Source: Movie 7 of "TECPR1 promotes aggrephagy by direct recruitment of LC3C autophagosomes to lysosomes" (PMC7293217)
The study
The authors ask how TECPR1, a protein known from earlier work to localise to lysosomes, and LC3C, an ATG8-family protein attached to autophagic membranes, take part in the autophagy of protein aggregates, in HeLa cells and human neural stem cells.

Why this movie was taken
It follows both proteins over time in living human neural stem cells (derived from H9 embryonic stem cells) transfected with normal GFP-TECPR1 (green) and RFP-LC3C (red); overlap appears yellow. The text says the cells were treated with puromycin, which induces protein aggregates. Each frame is a 3D volume of one cell reconstructed from a z-stack. Single panel, 9 frames; the printed clock runs from 00:00 to 19:20, probably min:s (units are not printed), so about 2 min 25 s per frame if evenly spaced. The arrowhead marks a TECPR1-positive structure. Scale bar 5 µm.

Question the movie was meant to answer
How do LC3C puncta and TECPR1-positive structures move and behave relative to each other over time?

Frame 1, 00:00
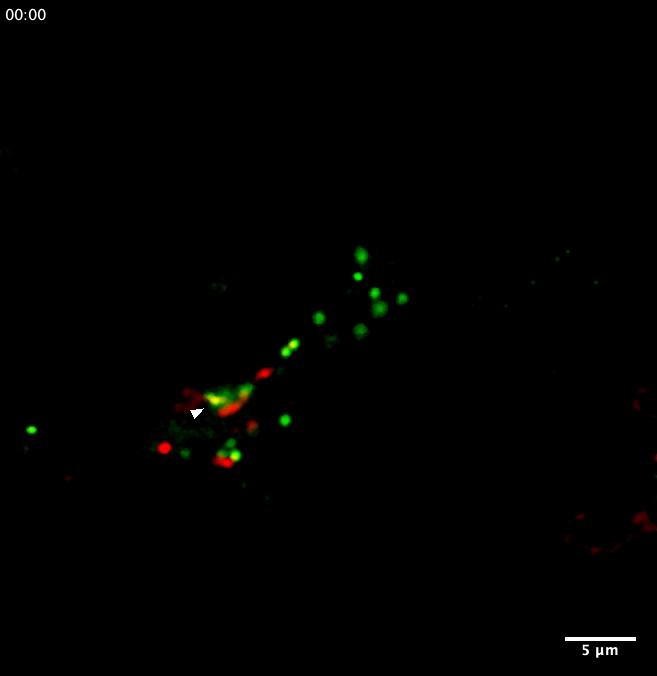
This human neural stem cell is under puromycin, which makes ribosomes release truncated, misfolding peptides that collect into aggregates too large for the proteasome, so autophagy has to clear them. Normally a phagophore carrying lipidated ATG8 proteins, here reported by RFP-LC3C, wraps the cargo, closes into an autophagosome and fuses with a lysosome, whose hydrolases digest it. GFP-TECPR1 probably marks mainly lysosomes; other studies find that it binds phosphoinositides and implicate it in autophagosome-lysosome fusion through ATG12-ATG5 on the autophagosome [PMC10481663]. The movie asks whether LC3C membranes and TECPR1 compartments meet, stay together or merge.

At the start, the two proteins occupy mostly separate compartments: about a third of the LC3C signal lies over TECPR1. TECPR1 sits on round bodies roughly 0.5 to 0.9 µm across at half-maximum, many of them strung out from the main cluster, probably along a process or microtubule tracks. LC3C is concentrated nearer the cluster, in compact puncta and elongated bodies. At the arrowhead, an irregular TECPR1 structure about 3.5 µm long lies against an elongated LC3C body, and its near end already overlaps strong LC3C; a smaller group nearby shows the same side-by-side arrangement. These contacts could be docking, partial fusion or crowding closer than the microscope resolves. The aggregates are unlabelled, so cargo can only be inferred.

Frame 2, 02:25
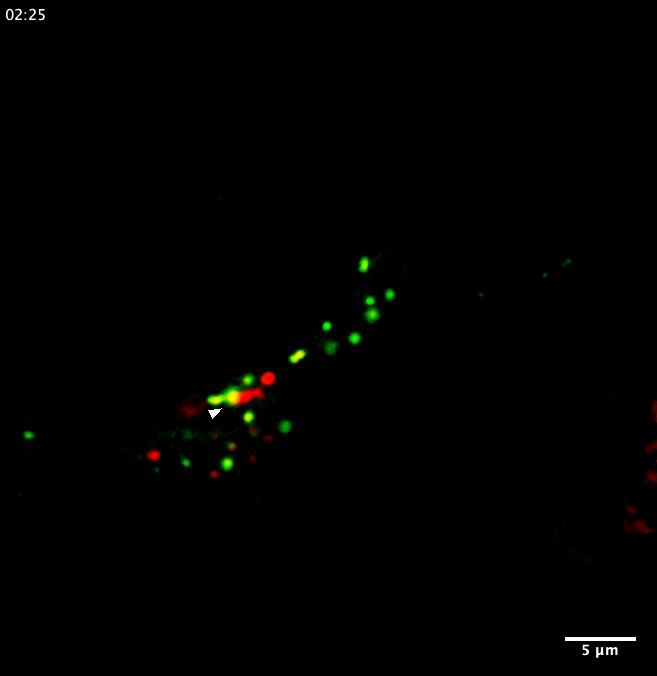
The arrowhead contact has tightened while one in the lower group came apart, so association at one site proceeds independently of the other; whether partners are chosen or simply jostled together cannot be told. The irregular TECPR1 structure has drawn into a narrow body, with a round portion about 1 µm across that now carries strong LC3C, and the LC3C lying over the structure has risen by about a third. The LC3C body, which lay along its flank, now extends from that portion end-on. This fits closer docking, perhaps progressing toward fusion, but rotation or stacking within the volume could also create the overlap. A TECPR1 body just beside it may have split off or been a neighbour already. Below it, where an LC3C punctum carried almost no TECPR1, a bright TECPR1 body now coincides with a similar amount of LC3C, probably a new association.

In the lower group, the large LC3C body is no longer beside the TECPR1 cluster; a smaller punctum and a TECPR1 body with weak LC3C remain, so the partners separated, moved or partly merged. Farther out, the TECPR1 pair, which already carried LC3C, has closed into one elongated body and the most distant body has gained weak LC3C. Most neighbours shifted by under 1 µm, suggesting short local movements rather than sustained transport.

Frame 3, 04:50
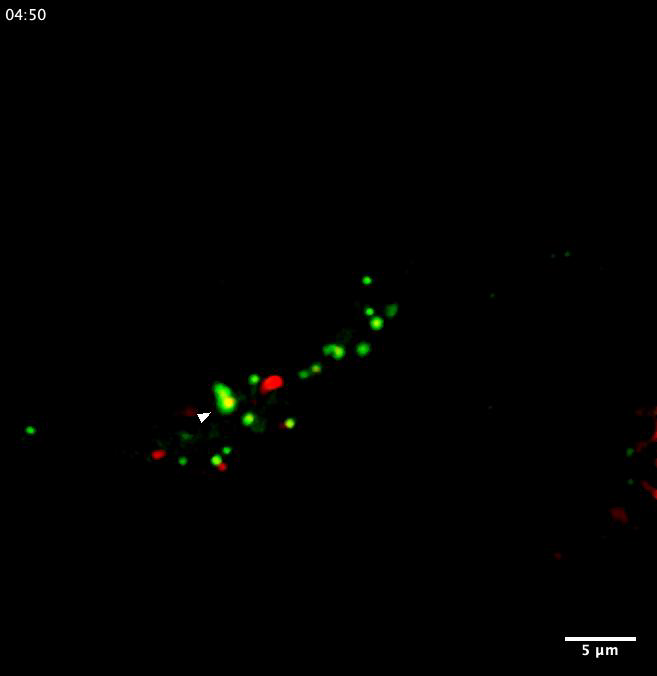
The TECPR1 structure at the arrowhead has compacted to about 2.3 µm long around an LC3C-rich core, while the LC3C arm that extended from it has gone. The arm does not seem to have been taken in whole: LC3C over the TECPR1 structure fell by roughly 40% as the arm vanished, rather than rising. The neighbouring LC3C body has grown from about 1.2 to 1.9 µm long and gained LC3C signal equal to only part of the loss, so some of the arm may have detached and joined it, and the rest dispersed, was degraded or passed out of view. The remaining core could lie inside a fused lysosome, where LC3C on the inner autophagosomal membrane would enter the lumen while TECPR1 stayed on the cytosolic face. A wrapped or overlying LC3C body would look the same.

In the lower group, a TECPR1 body carrying weak LC3C now touches an LC3C punctum, and an outlying TECPR1 body has gained LC3C with a faint punctum beside it, so new contacts are still forming. Farther out, the elongated LC3C-positive body is no longer there and two small bodies lie nearby, one of them with LC3C; its earlier closing may therefore have been a transient contact rather than fusion.

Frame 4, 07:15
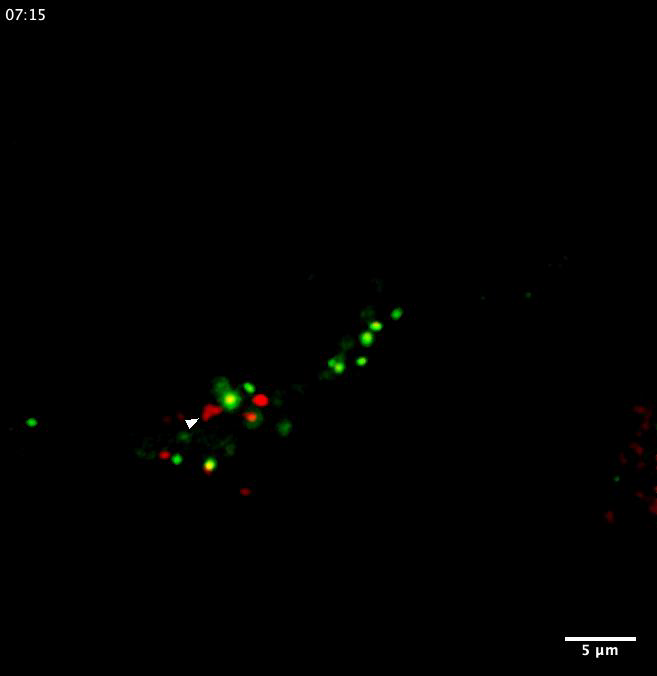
The TECPR1 structure near the arrowhead still has an LC3C core, but a much smaller one, and a wedge-shaped LC3C body now touches its flank. The round TECPR1 body, about 1.5 µm across, holds less than half the LC3C that lay over the structure before. The wedge carries several times the signal of the faint LC3C structure seen nearby, so that structure alone cannot account for it. Part of the former core may therefore have been an overlying LC3C body that has slid or turned into view, or LC3C membrane may have been released; a fresh LC3C body could also have arrived. The small core that stays central fits fusion or wrapping, without proving it.

Nearby, a TECPR1 body forms a dim halo around a strong, off-centre LC3C core with a short protruding tail. A brighter TECPR1 body with weaker LC3C occupied this place before, so TECPR1 has halved there while LC3C has nearly tripled: either uptake is under way or a different pair has moved in. The large LC3C neighbour has shrunk to about 1.2 µm and moved closer, so a fragment of it may have contributed.

In the lower group, the touching pair now overlaps strongly, suggesting that contact deepened within minutes, and another LC3C punctum has closed to about 0.9 µm from a TECPR1 body. Elsewhere, a previously LC3C-positive TECPR1 body appears to have dimmed and lost its LC3C, though it may be a different body.

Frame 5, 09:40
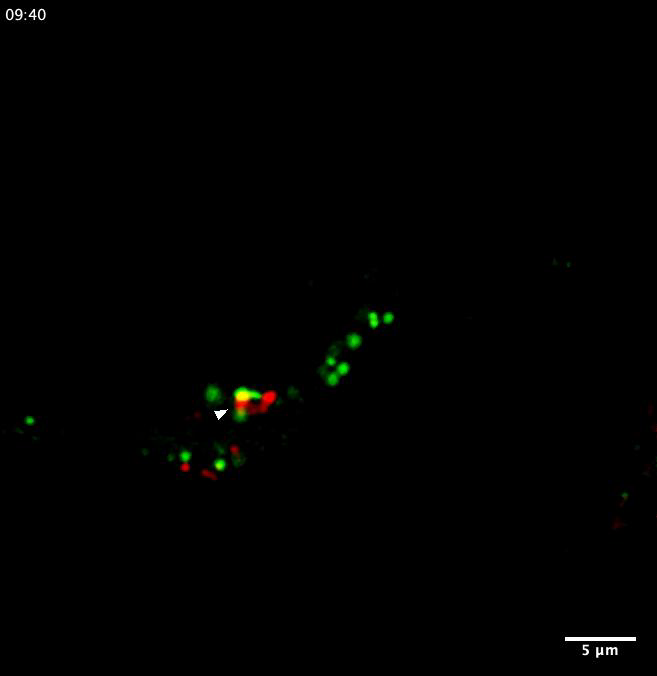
The TECPR1 and LC3C compartments near the arrowhead have gathered into one assembly about 3 µm across, so the contact site now looks like a hub where several membranes dock. The wedge-shaped LC3C body is no longer separate, and LC3C over the main TECPR1 body has risen about 2.5-fold, as expected if the wedge joined or overlies it; the assembly holds slightly more LC3C than its likely members did apart. LC3C overlaps that TECPR1 body strongly, continues to a dimmer TECPR1 body, and reaches the large LC3C neighbour through a faint bridge. A TECPR1 extension about 1 µm long points at that neighbour; it could be a tubule or simply the small TECPR1 body that was adjacent. The dim TECPR1 lobe has separated, so not every contact is retained.

In the lower group, the overlapping TECPR1 body has lost most of its LC3C and an elongated LC3C body lies about 1 µm away, so the deepened contact I described was probably reversible or mere overlap. The other LC3C punctum remains about 0.8 µm from its TECPR1 neighbour. The outlying TECPR1 bodies have also lost most of their weak LC3C. TECPR1 in them holds nearly steady and LC3C falls sharply in the neighbouring cell too, so reduced visibility of weak LC3C is at least as likely as degradation.

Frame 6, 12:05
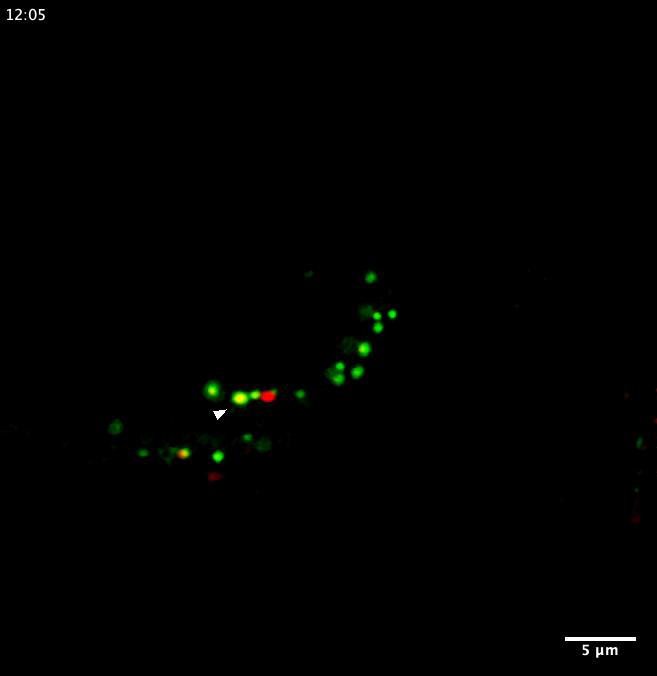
The hub at the arrowhead has resolved into a short chain, and LC3C membrane that bridged its members is no longer visible. A round TECPR1 body about 1.2 µm across carries LC3C through its centre, but with roughly 40% less signal than in the hub, and the chain as a whole holds about half the hub's LC3C. Absorption by this body therefore does not account for the lost bridge; its membrane may have retracted, been degraded or moved out of view. The TECPR1 extension now looks like a separate small body with weak LC3C, so a tubule is less likely unless it pinched off. It touches the large LC3C body, which stays compact and largely TECPR1-free.

The separated TECPR1 lobe has brightened and shows an LC3C core. In the lower group, the LC3C punctum that had closed from about 1.8 µm at 04:50 to 0.8 µm now overlaps a TECPR1 body almost completely: a stepwise approach ending in docking or merger, if these are the same bodies. Weak LC3C has returned to one outlying TECPR1 body, so its loss was not bleaching or degradation, though most others stay LC3C-poor. The isolated TECPR1 body far from the cluster is gone, and a dim one has appeared about 6 µm nearer, by rapid transport or because a different body came into view.

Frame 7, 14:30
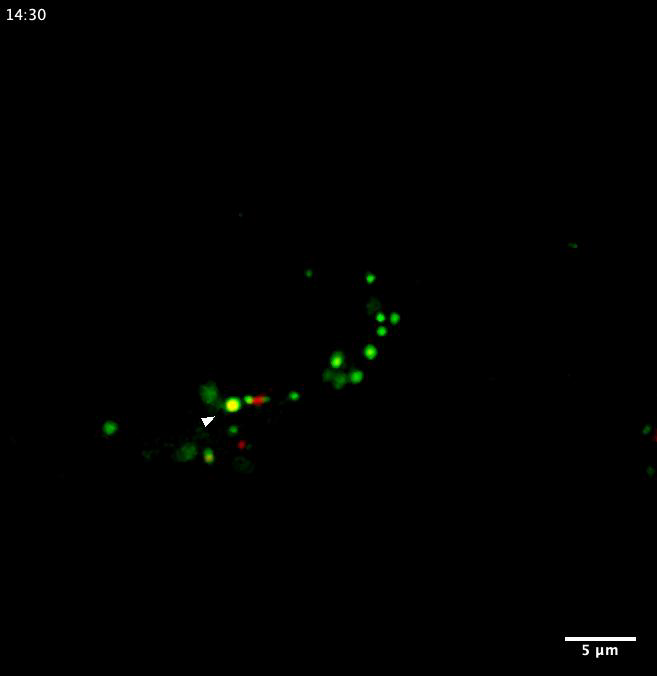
The TECPR1 body at the arrowhead has kept its LC3C after detaching from the chain, so the two membranes now behave as one unit. It has rounded to about 1.2 µm, with LC3C filling most of its interior inside a thin TECPR1 rim, and it moved about 0.7 µm with the two proteins still concentric. This favours fusion or complete engulfment over side-by-side docking, though the rim is near the resolution limit. RFP usually resists lysosomal acid, so persistent signal would not show that digestion has stalled.

The large LC3C body is thinner and dimmer, with small TECPR1 bodies at both ends. They may be drawing membrane from it, or it may have turned or left focus. The neighbouring TECPR1 lobe has become diffuse and lost its LC3C core, so that association was not stable or was only overlap.

In the lower group, a TECPR1 body now carries LC3C at one end. It may be the earlier docked pair, moved about 1.7 µm, or a new pairing of the TECPR1 body and LC3C punctum that lay nearby.

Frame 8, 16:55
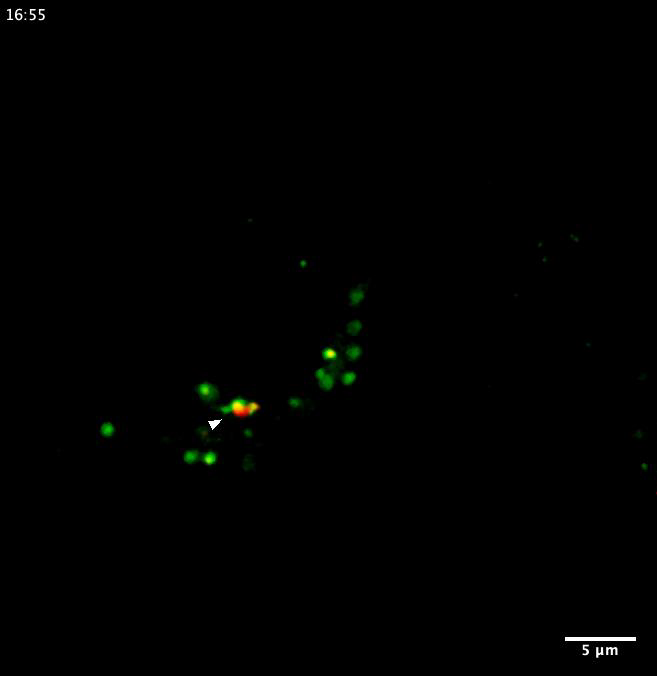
The TECPR1 body at the arrowhead has re-engaged LC3C membrane, so the hub forms, loosens and forms again. The gap of roughly 1 µm to the large LC3C body has closed, giving an assembly about 2.8 µm long. A broad LC3C mass now presses on the TECPR1 body's flank with only partial overlap, suggesting docking, while the small TECPR1 body at the far end has gained LC3C, perhaps by taking up membrane. The centred LC3C filling is gone, so my "one unit" reading was too firm: rotation could expose a side-by-side pair, or the core could have been partly expelled. A TECPR1 tail about 1 µm long, opposite the contact, may be a tubule or an attached small body.

In the lower group, the pair has become a rounder TECPR1 body with weaker LC3C, and the nearby punctum is gone. An outlying TECPR1 body shows stronger LC3C without a visible docking partner; focus, unseen fusion or direct LC3C recruitment could explain this.

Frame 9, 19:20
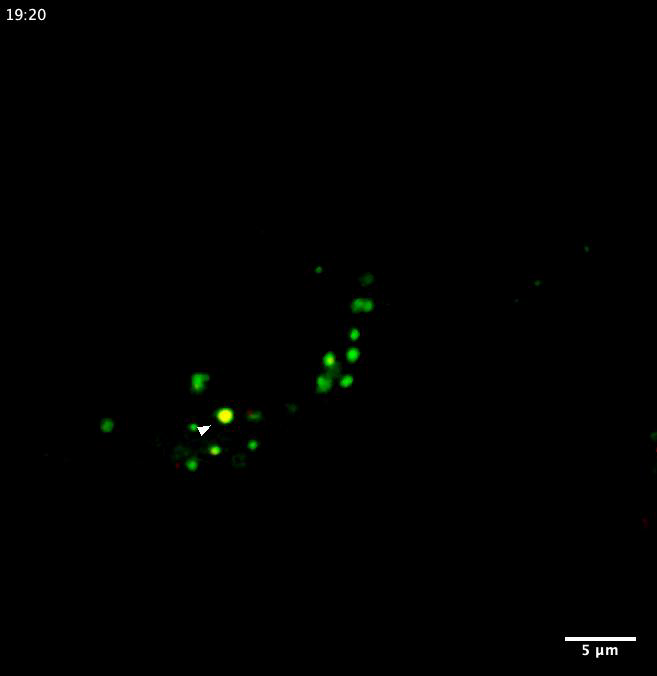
The TECPR1 body at the arrowhead has probably merged with part of the LC3C mass that was pressing on its flank. The 2.8 µm assembly is now a single round body about 1.2 µm across, with strong LC3C centred in it inside a thin TECPR1 rim, and the large LC3C body is gone. Rounding up after partial overlap fits fusion or complete engulfment, and this body holds more LC3C than it overlapped before. It holds only about 60% of the assembly's LC3C signal, though, so the rest was compacted beyond what the display records, degraded or dispersed. A stacked pair could look the same, and the merger itself fell between frames.

The assembly's other members seem to have dispersed: a small TECPR1 body about 2.4 µm away may be the former tail, making an attached body or pinched-off tubule likelier. A dim TECPR1 body with an LC3C speck on the opposite side may be the far-end partner.

In the lower group, one TECPR1 body has regained LC3C, while the outlying one has weakened. All bright LC3C now lies with TECPR1, against about a third at the start. This shift comes mainly from loss of TECPR1-free LC3C, since the amount with TECPR1 has not grown, so it does not by itself show capture. Repeated, partly reversible contacts may end in lasting union, but this last one has yet to prove stable.

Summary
Under puromycin, these human neural stem cells make truncated peptides that aggregate and must be cleared by autophagy. LC3C membranes, probably autophagosomal, meet TECPR1 bodies, probably lysosomal. At 00:00 the two proteins lay mostly apart, with a few side-by-side contacts near the cluster. By 04:50 the TECPR1 structure at the arrowhead had drawn into a compact body with an LC3C-rich core, but it lost LC3C as the adjoining arm vanished. By 09:40 several LC3C and TECPR1 bodies had gathered into one assembly about 3 µm across, and LC3C over the main TECPR1 body rose about 2.5-fold. The assembly loosened, with half its LC3C gone by 12:05, and left a round TECPR1 body filled with LC3C at 14:30. A broad LC3C mass pressed on it at 16:55. At 19:20 the arrowhead body was again round, about 1.2 µm across and LC3C-filled, and the large LC3C body was gone. In the lower group, contacts formed and parted, and one LC3C punctum approached a TECPR1 body stepwise until they overlapped at 12:05. Most outlying TECPR1 bodies carried little LC3C, although several held weak signal from 02:25 to 07:15. The system therefore probably works by repeated, partly reversible docking, with some contacts leading to merger.

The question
The movie answers this partly. LC3C bodies and TECPR1 structures make short local movements, meet, overlap, and sometimes separate. The arrowhead TECPR1 structure engages LC3C repeatedly: side by side at 00:00, with a core at 04:50, in an assembly at 09:40, LC3C-filled at 14:30, docked at 16:55 and filled again at 19:20. The strongest evidence for fusion or engulfment is the last step, where an off-centre contact becomes a concentric body, and the joint movement of both proteins between 12:05 and 14:30. Fusion itself is not shown, because about 2.4 minutes separate frames, bodies cannot be tracked with certainty, and stacking could mimic merger. A companion movie that rotates this cell at another time keeps LC3C overlapping the TECPR1 structure at the angles where it can be seen, which argues against pure stacking, though depth is blurred. In a companion movie with TECPR1ΔPH-2xFYVE, LC3C stays beside ring-shaped TECPR1 compartments for 9:40 without filling them, as expected if contact alone is not enough. That is one field with a rerouted protein, so it does not prove that TECPR1 is required. Neither aggregate delivery nor digestion can be judged.

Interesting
1. Bright, TECPR1-free LC3C disappears by 19:20, and total LC3C signal in the cell falls by about 70% while TECPR1 holds steady. Bright LC3C within TECPR1 bodies does not increase overall, so capture alone cannot explain the change; LC3C could be degraded, removed from membranes, bleached or shown less visibly. I am sure of the change but not of its cause, since LC3C also falls in the neighbouring cell, which lies at the edge of view. Photoconvertible LC3C with a bleaching control would test this.

2. Most outlying TECPR1 bodies stay LC3C-poor, whereas those in the cluster engage it repeatedly. TECPR1 compartments may differ in fusion competence, or may simply meet LC3C less often. I am fairly sure of the pattern; LAMP1, pH and cathepsin probes would separate these.

3. An isolated TECPR1 body, nearly still until 09:40, is absent at 12:05, when a dim one lies about 6 µm nearer the cluster; that one brightens by 14:30 and then hardly moves. This could be a burst of microtubule transport toward the hub. My confidence is low, as the brightening also fits another body coming into view; imaging every few seconds with and without nocodazole would tell.

